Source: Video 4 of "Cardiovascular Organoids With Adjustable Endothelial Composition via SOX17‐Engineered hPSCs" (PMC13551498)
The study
The authors grow 3D cardiovascular organoids from human H9 pluripotent stem cells, usually a 2:1 mix of unedited H9 cells and H9 cells carrying doxycycline-inducible SOX17. They use them to test responses to doxorubicin, to cryoinjury with or without captopril, and to isoproterenol.

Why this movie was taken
The supplement does not describe Video 4, so its purpose and treatment are unsure. The frames look like brightfield, with no fluorescent marker, and show one field with no labels. The described Video 3 is a brightfield comparison of organoid contractile activity before (left) and after (right) isoproterenol (about 100 µM in the medium, changed daily for 3 days). This file may be one half of that pair, but which half is unknown, and it may instead be another condition. The organoids were cultured singly in U-bottom 96-well plates. The dark object in the centre is presumably the organoid. No clock or scale bar is printed; frame interval and scale are not given. The file has 25 frames, of which only about 3 are distinct.

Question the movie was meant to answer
Is there any visible contractile movement of the organoid, and if so, where and how large is it?

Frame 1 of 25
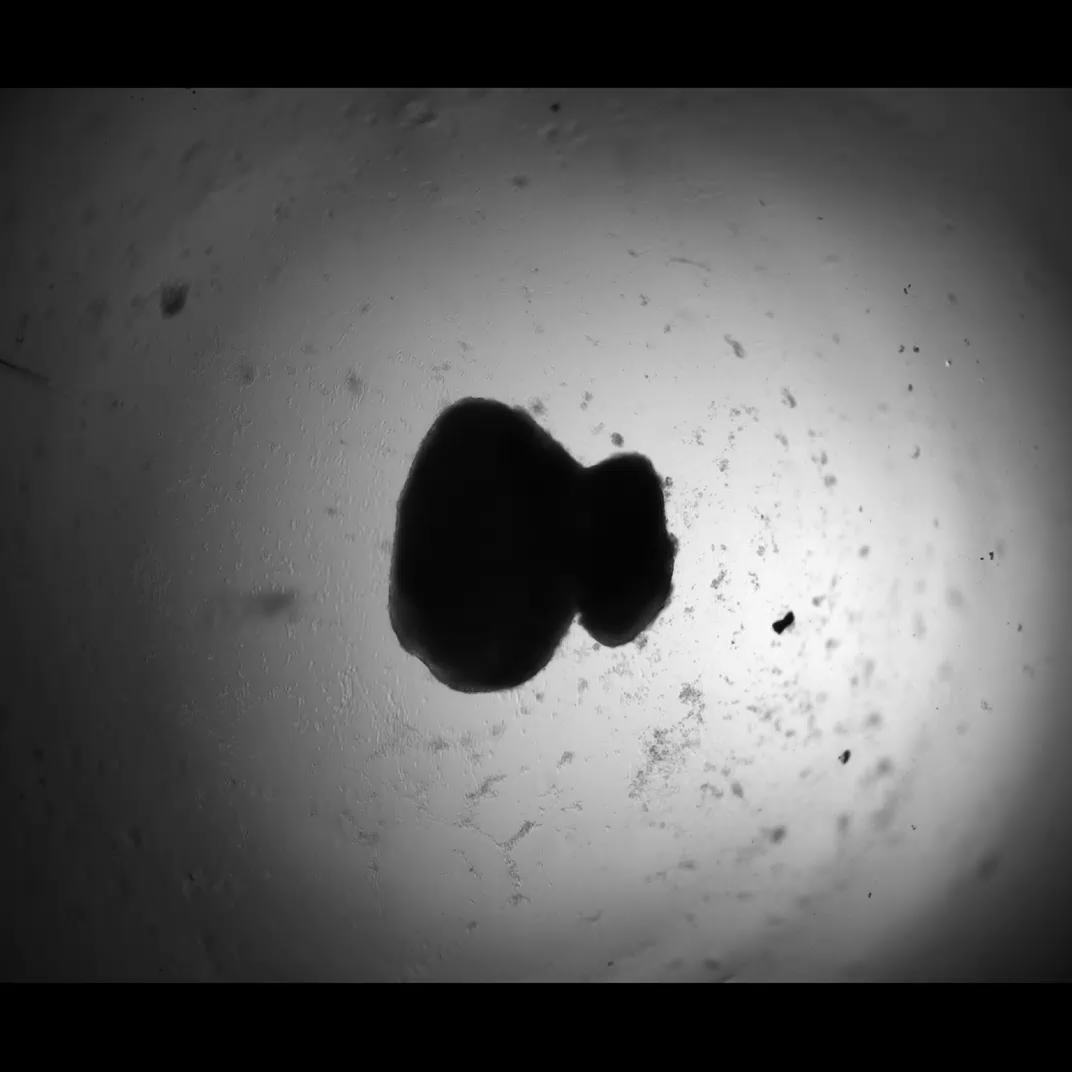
The organoid is a compact three-dimensional tissue grown from human H9 stem cells, probably a mix of unedited cells and cells whose inducible SOX17 drives them toward endothelium. In cardiac organoids generally, cardiomyocytes depolarise, calcium enters and triggers further release from the sarcoplasmic reticulum, and sarcomeres shorten; gap junctions spread the excitation so that neighbouring cells pull together. Isoproterenol, if this organoid received it, would act through β-adrenergic receptors and cAMP to raise beating rate and force, but the treatment here is unknown. The recording asks whether the tissue contracts, and where.

The organoid has two unequal lobes joined at a broad waist, which could reflect fusion of two aggregates or uneven growth of one; a single frame cannot separate these. The tissue is too thick and dense to transmit light, so myocardium, endothelium and any cavity or dead core are hidden, and contraction can be read only from its outline. The margin is mostly smooth and continuous, suggesting a cohesive surface layer, with a rougher patch on the smaller lobe's free side. Clumps and granules lying around it are probably shed cells and debris. One still cannot show whether the organoid is relaxed, contracted or quiescent, so this outline serves as the reference.

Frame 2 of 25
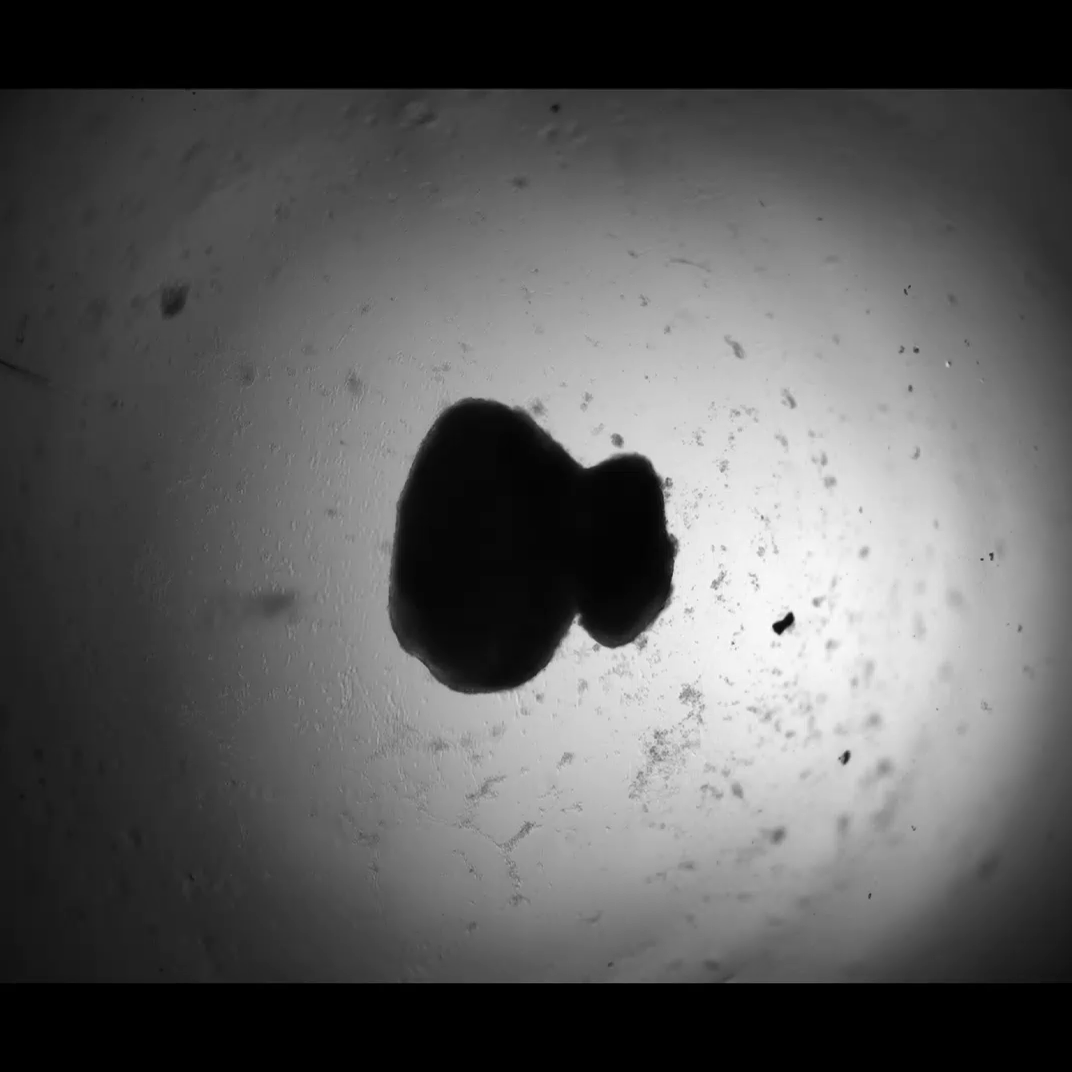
The organoid shows no measurable contraction over this interval. Its two lobes keep their length and width, the waist does not narrow, and the rough patch on the smaller lobe stays in place. The tissue edge shifts very slightly, but the loose debris shifts in the same direction by a similar amount, and so does the border of the picture itself, so the whole image moved rather than the muscle. A beat would draw the margin inward, or swing one lobe against the other, relative to that debris.

This does not show that the cardiomyocytes are silent. The tissue may be between beats, and two neighbouring images of unknown spacing could easily fall in the pause. Shortening could also be too small or too deep to displace the margin, particularly if non-contractile cells or matrix stiffen the surface, which is a guess here. Nothing in this pair supports or excludes an isoproterenol response.

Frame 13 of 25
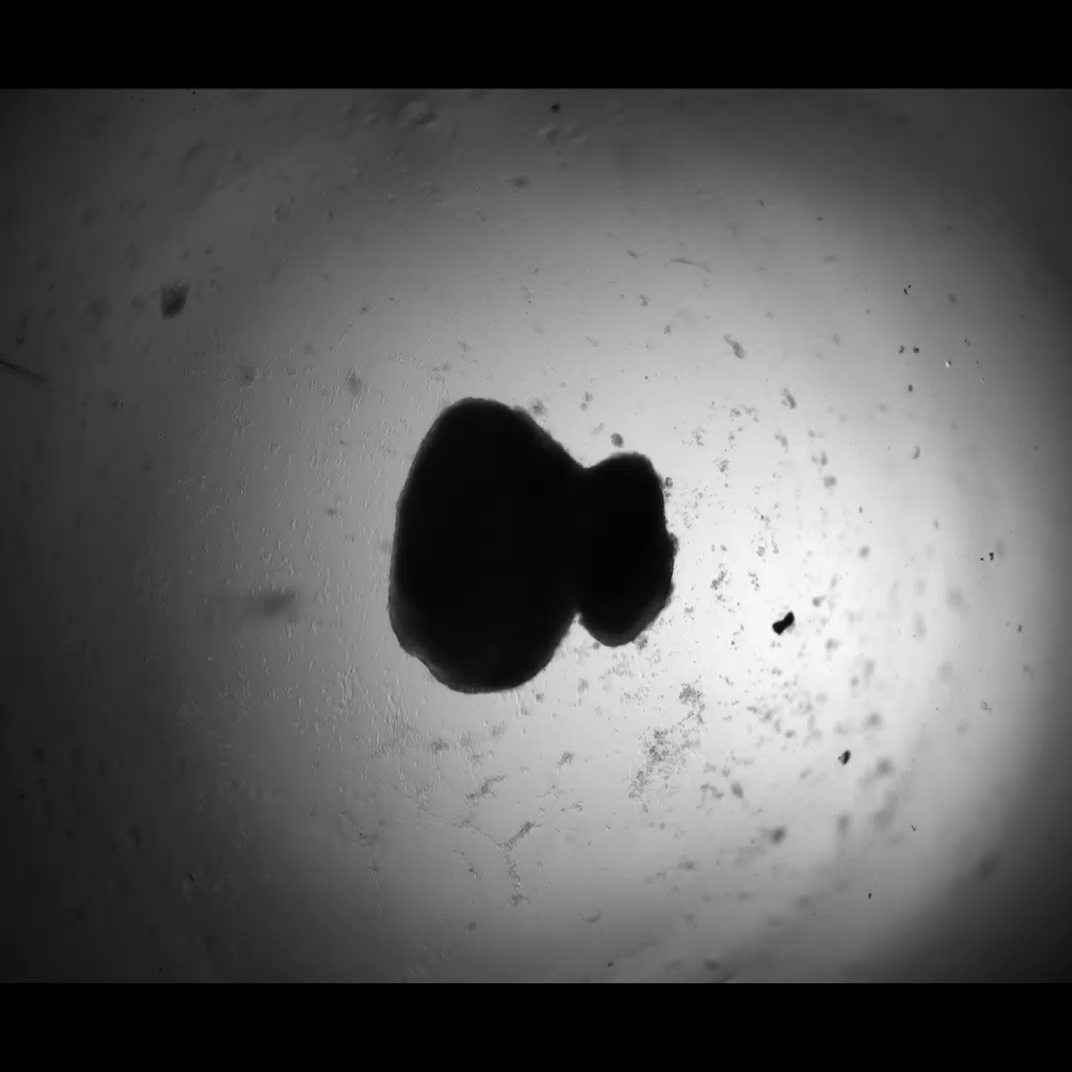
The smaller lobe twitches against the larger one, and this is most likely the onset of a heartbeat-like contraction. From frame 3 to frame 12 the organoid is at rest, with both lobes steady relative to the debris; then, within one frame, both ends of the smaller lobe jump the same way, roughly along the larger lobe's long axis, by about 0.4% of the smaller lobe's length. The debris does not move at all. The jump is tiny but well above the resting jitter, and a sudden start after a still period suits synchronous cardiomyocyte firing better than slow settling.

The smaller lobe is carried or tilted more than it is shortened: any shortening is no more than about 0.3% of its length. The larger lobe's two ends hold still, but its flank opposite the waist moves outward very slightly in the same frame, so it is perhaps not a passive anchor. Cardiomyocytes near the waist, or on one side of a lobe, could pull unevenly and swing the smaller lobe about the junction; which cells pull is hidden in the opaque tissue. A fluid nudge is less likely, because the loose debris stays put. A return to the starting position would confirm a beat.

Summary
The organoid is a dense, two-lobed cardiovascular tissue that rests for most of the recording and makes one very small twitch, centred on its smaller lobe. In cardiac organoids generally, electrical excitation spreads through gap junctions, calcium rises in each cardiomyocyte and sarcomeres shorten together. Force reaches the outline only if enough muscle cells pull in concert against the surrounding endothelial, stromal and matrix components, none of which can be identified here.

Frame 1 provides the reference shape. By frame 2 the tissue, the debris and the picture border have moved together, which is image motion rather than contraction. From frame 3 to frame 12 the organoid is at rest. Between frames 12 and 13 the smaller lobe jumps by about 0.4% of its length along the larger lobe's long axis, peaks at about frame 14 and then returns more slowly, most of the way by frames 17 to 18, while the debris stays still. No second twitch follows by frame 25. A fast start and a slower return are the shape of a cardiac twitch, contraction followed by relaxation. Without a clock, these frame numbers cannot be turned into seconds, and one event cannot establish a rhythm.

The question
Yes, contractile movement is visible, but it is barely above the limit of detection by eye. It is one twitch, about frames 13 to 18, in which the smaller lobe moves mainly as a unit by about 0.4% of its length, with shortening of no more than about 0.3%. The larger lobe's ends and the upper side of the waist hold still, but its flank opposite the waist moves outward by about a quarter as much and returns with the twitch, so both lobes are probably mechanically involved. The reversal, with motionless debris, argues against settling or flow. That muscle drives it is inferred from this time course, since no calcium or voltage signal was recorded. Force and any isoproterenol effect cannot be judged from this file alone, because treatment and timing are unknown.

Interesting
The paper's Video 3 shows a similar two-lobed organoid whose smaller lobe twitches about four times in 25 frames, every five to six frames, against once here. If the two files share a frame rate and are the two halves of the isoproterenol pair, this one would be the slower, probably untreated state; both conditions are guesses. In other human cardiac organoids, 100 µM isoproterenol raised beating from 30 to 40 beats per minute (PMC5618030). Longer time-stamped recordings of the same organoid before and after drug would settle it.

The smaller lobe swings while most of the larger one barely moves, suggesting uneven distribution of cardiomyocytes or looser mechanical attachment. The difference in motion is fairly certain, its cause is not. Fast recording with debris-referenced tracking and a myosin inhibitor such as blebbistatin or mavacamten would confirm active pulling; calcium imaging would test whether excitation crosses the waist; cardiac troponin T and CD31 staining of sections would map muscle and endothelium.

The two lobes meet at a broad waist, which could mean fused aggregates or uneven growth of one, and the smaller lobe's free side is rough, with granular material nearby that could be shed cells, budding tissue or adherent debris. The shapes are certain, their origins are guesses. Daily imaging from seeding, with live/dead dyes and cleaved caspase-3 staining, would tell fusion from outgrowth and injury from budding.

